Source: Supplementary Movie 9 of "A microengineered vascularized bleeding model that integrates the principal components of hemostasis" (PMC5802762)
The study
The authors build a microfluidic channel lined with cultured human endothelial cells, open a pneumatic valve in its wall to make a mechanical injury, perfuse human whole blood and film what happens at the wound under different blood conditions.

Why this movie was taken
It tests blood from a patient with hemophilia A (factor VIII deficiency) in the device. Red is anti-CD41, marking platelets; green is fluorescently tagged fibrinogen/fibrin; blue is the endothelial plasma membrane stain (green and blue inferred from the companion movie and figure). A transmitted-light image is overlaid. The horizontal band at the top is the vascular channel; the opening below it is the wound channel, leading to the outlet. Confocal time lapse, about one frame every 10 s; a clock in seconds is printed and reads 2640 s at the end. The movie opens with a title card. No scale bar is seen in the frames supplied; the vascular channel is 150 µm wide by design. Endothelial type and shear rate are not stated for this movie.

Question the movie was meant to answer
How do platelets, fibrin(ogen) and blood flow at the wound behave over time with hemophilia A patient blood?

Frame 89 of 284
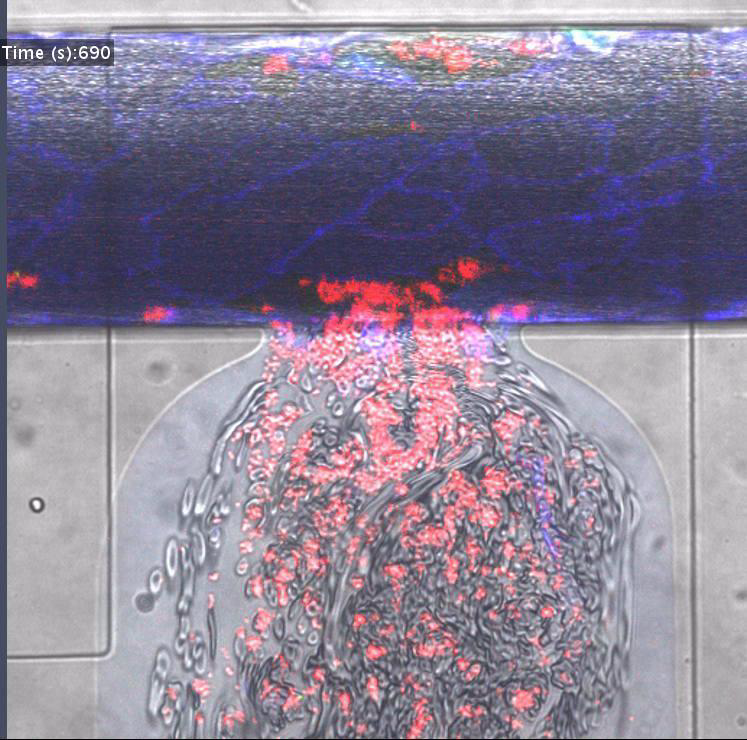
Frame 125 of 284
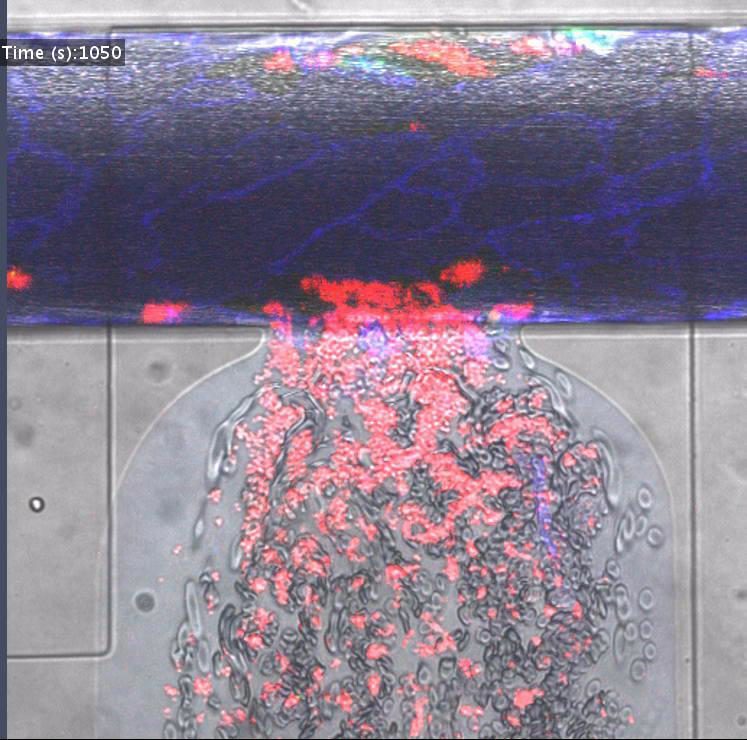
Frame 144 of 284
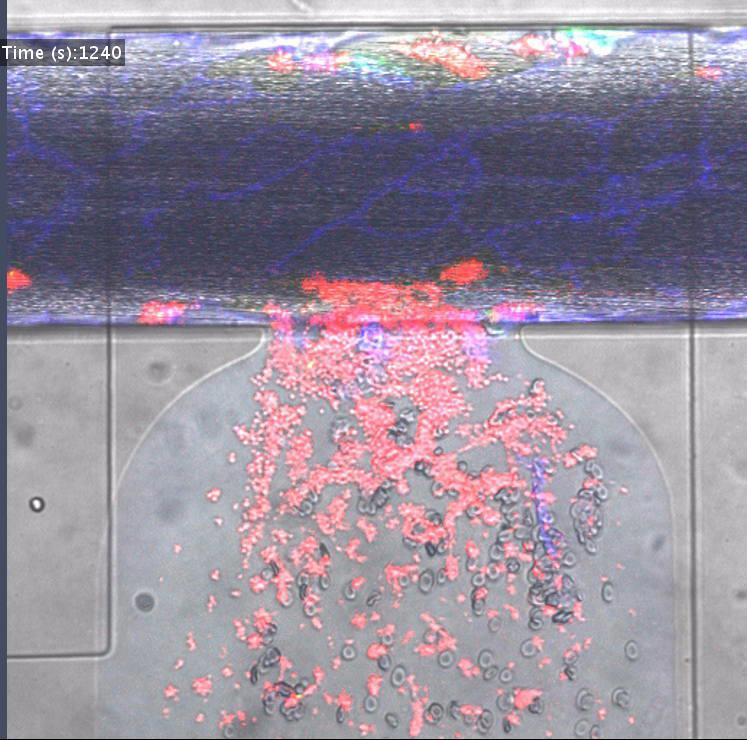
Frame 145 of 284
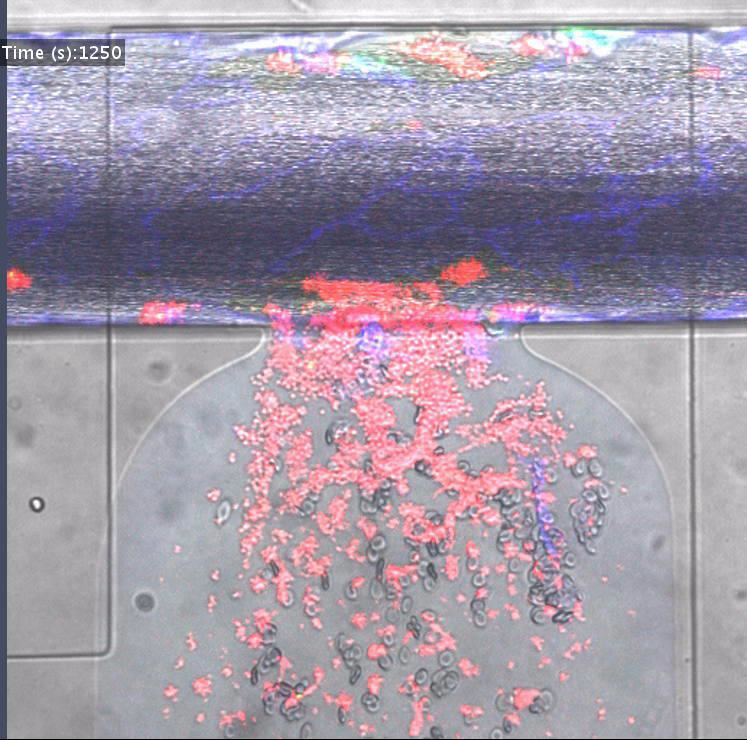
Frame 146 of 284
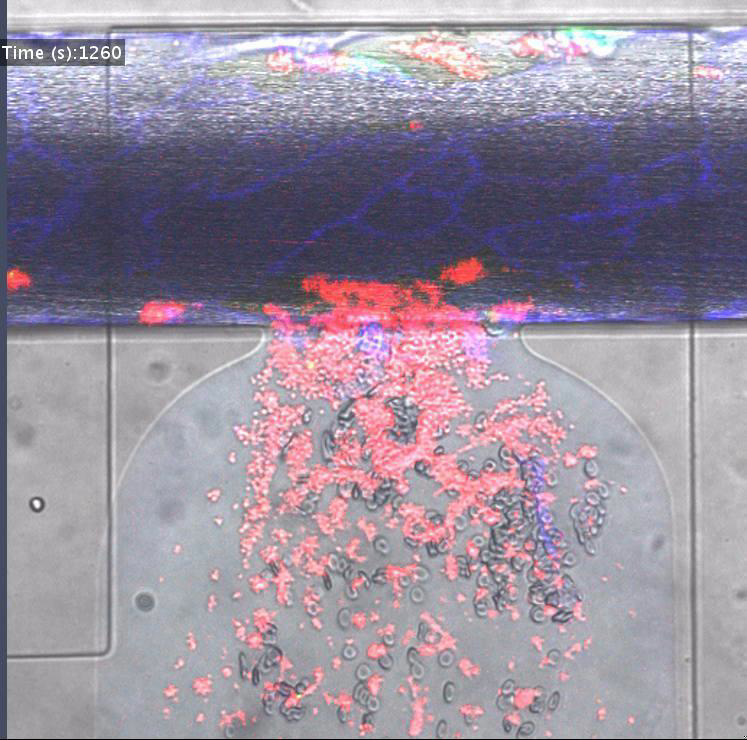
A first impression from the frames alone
Endothelial remnants stay inside the plug, change shape, and border both persistent leak paths. Frames: a diffuse membrane-stained patch in the mouth (from about frame 57) is drawn out down the channel at frame 154, then becomes a compact rounded body by about frames 178-186, with a second granular patch below it. CD41 is weak over both. The late central seam runs along their flank, and the other leaking cleft starts near the membrane-stained wound edge. Known: endothelium restrains platelets through prostacyclin, nitric oxide and CD39. Inference: embedded living cells or membrane could leave poorly adhesive seams, so the plug would leak at tissue-platelet interfaces as well as through weak fibrin. The notes do not discuss these embedded bodies.

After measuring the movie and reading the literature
Leaks beside trapped vessel-lining cells lack special cause
In one clot from hemophilia blood, scraps of vessel-lining cells stay trapped and two slow leaks run near them, but the tests do not show that the scraps cause the leaks, and the source paper finds that such scraps collect fibrin.

Two things must be said first. No label in this movie tells whether the trapped bodies are alive, so the proposed mechanism cannot be tested here. And my alternative, that the leaks are leftover jet, passes its own test only in frames 100-140.

Opening the valve tears the endothelium, and pieces remain in the wound. In this one hemophilia wound a membrane-stained flap hangs into the mouth from about frames 33-40, with a fainter patch below it and a stained wound edge on the right. The first reader saw real bodies but dated them late. The flap is not drawn out at frame 154 and does not suddenly round up by 178-186. It shrinks by about a third. CD41 over flap and patch is 35 and 22, against about 80 in nearby plug, but the leaking wound edge carries 58.

From frame 140, two of five membrane borders carry high motion, both facing the original jet. Earlier, motion also appeared near the left flap and outside the right edge. The left lane follows the flap as it retracts; the right lane does not follow its edge. Shifted-map tests of nearness to membrane range from P 0.00 to 0.81 with the stain threshold and the box. Inside the early-jet area, motion increases away from membrane in all 12 tests. In Movies 1 and 8 one window of eight favours nearness.

The best reading is that the jet ran between flap and wound edge, platelets filled the middle, and margins stayed open. Motion in the middle falls from about 30 to about 10, then partly returns to 15. Late motion resembles early motion (rho 0.33-0.63), yet shifted maps overlap the jet as well in 20-34% of cases. I hold this at 55%.

The idea that living endothelium repels platelets runs against the paper. Wounded cells expose phosphatidylserine, carry vWF and collect fibrin when detached; healthy plugs hold similar bodies; channels without endothelium did not reach hemostasis. The authors attribute the instability of hemophilia plugs to too little fibrin(ogen) to glue them. Still, a mechanical gap beside a shrinking flap is not excluded.

The bodies are visible in Fig. 5f and their kind is described in Supp Fig. 5. What is left is the position of leak lanes in one wound. Mapping lanes against membrane in the four patient and eight antibody-treated experiments would settle whether it recurs.

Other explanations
1. Living endothelium keeps platelets off (prostacyclin, NO, CD39), leaving weak seams (first reader). For: low CD41 over body and patch; left lane hugs the body. Against: body's left border is at background; the leaking wound edge carries CD41 58; the paper finds wounded endothelium PSer-positive, with vWF and fibrin, and no hemostasis without endothelium, n=3. In Movie 1 a mouth box including the flap reaches green-minus-red 103 at frame 100 against 25 below it; Fig. 1e marks fibrin there at 10 min. About 10%.

2. Mechanical gap: a stiff shrinking body parts from the plug without any anti-platelet signal. For: left lane follows the retracting flank. Against: no gap on its left; right lane does not track. About 20%.

3. Chance position. For: most proximity tests are unremarkable. Against: the left lane stays beside the body for much of the movie. About 13%.

4. Display artefact. Bodies are in a separate channel in Fig. 5f; drift excluded. Under 2%.

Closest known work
Nearest: PMC5802762 (source, opened). Same device, blood type and kind of remnant; it concludes injured endothelium is procoagulant and that low fibrin explains instability. Left as new: only the position of leak lanes beside a flap, in 1 wound.
PMC8445961 (opened, passages): mouse vein puncture thrombi contain vaults continuous with the lumen; same idea of channels through a plug, but normal mice and no embedded endothelium in the passages read.
PMC9412763 (opened, passages): the same type of device; MBL forms a wall at injured cells; no leak lanes in the passages read.
PMC10231993, PMC10231982 (abstracts only): endothelial PS supports fibrin formation.

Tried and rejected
Abrupt shape change at 154-186: rejected. Drift: rejected. Membrane proximity by shifted maps: threshold-dependent. Mirror test: late motion at the stricter threshold is nearer to membrane than its mirror image (29-30 against 51-54 px in 240-284), in favour of proximity. Lane against edge: positive left, negative right. Early-jet overlap: clear only in frames 100-140. Movies 1 and 8: 1 of 8 windows positive. First overlay failed, redone. Six searches gave no report of leak lanes beside endothelial remnants in titles or openings.

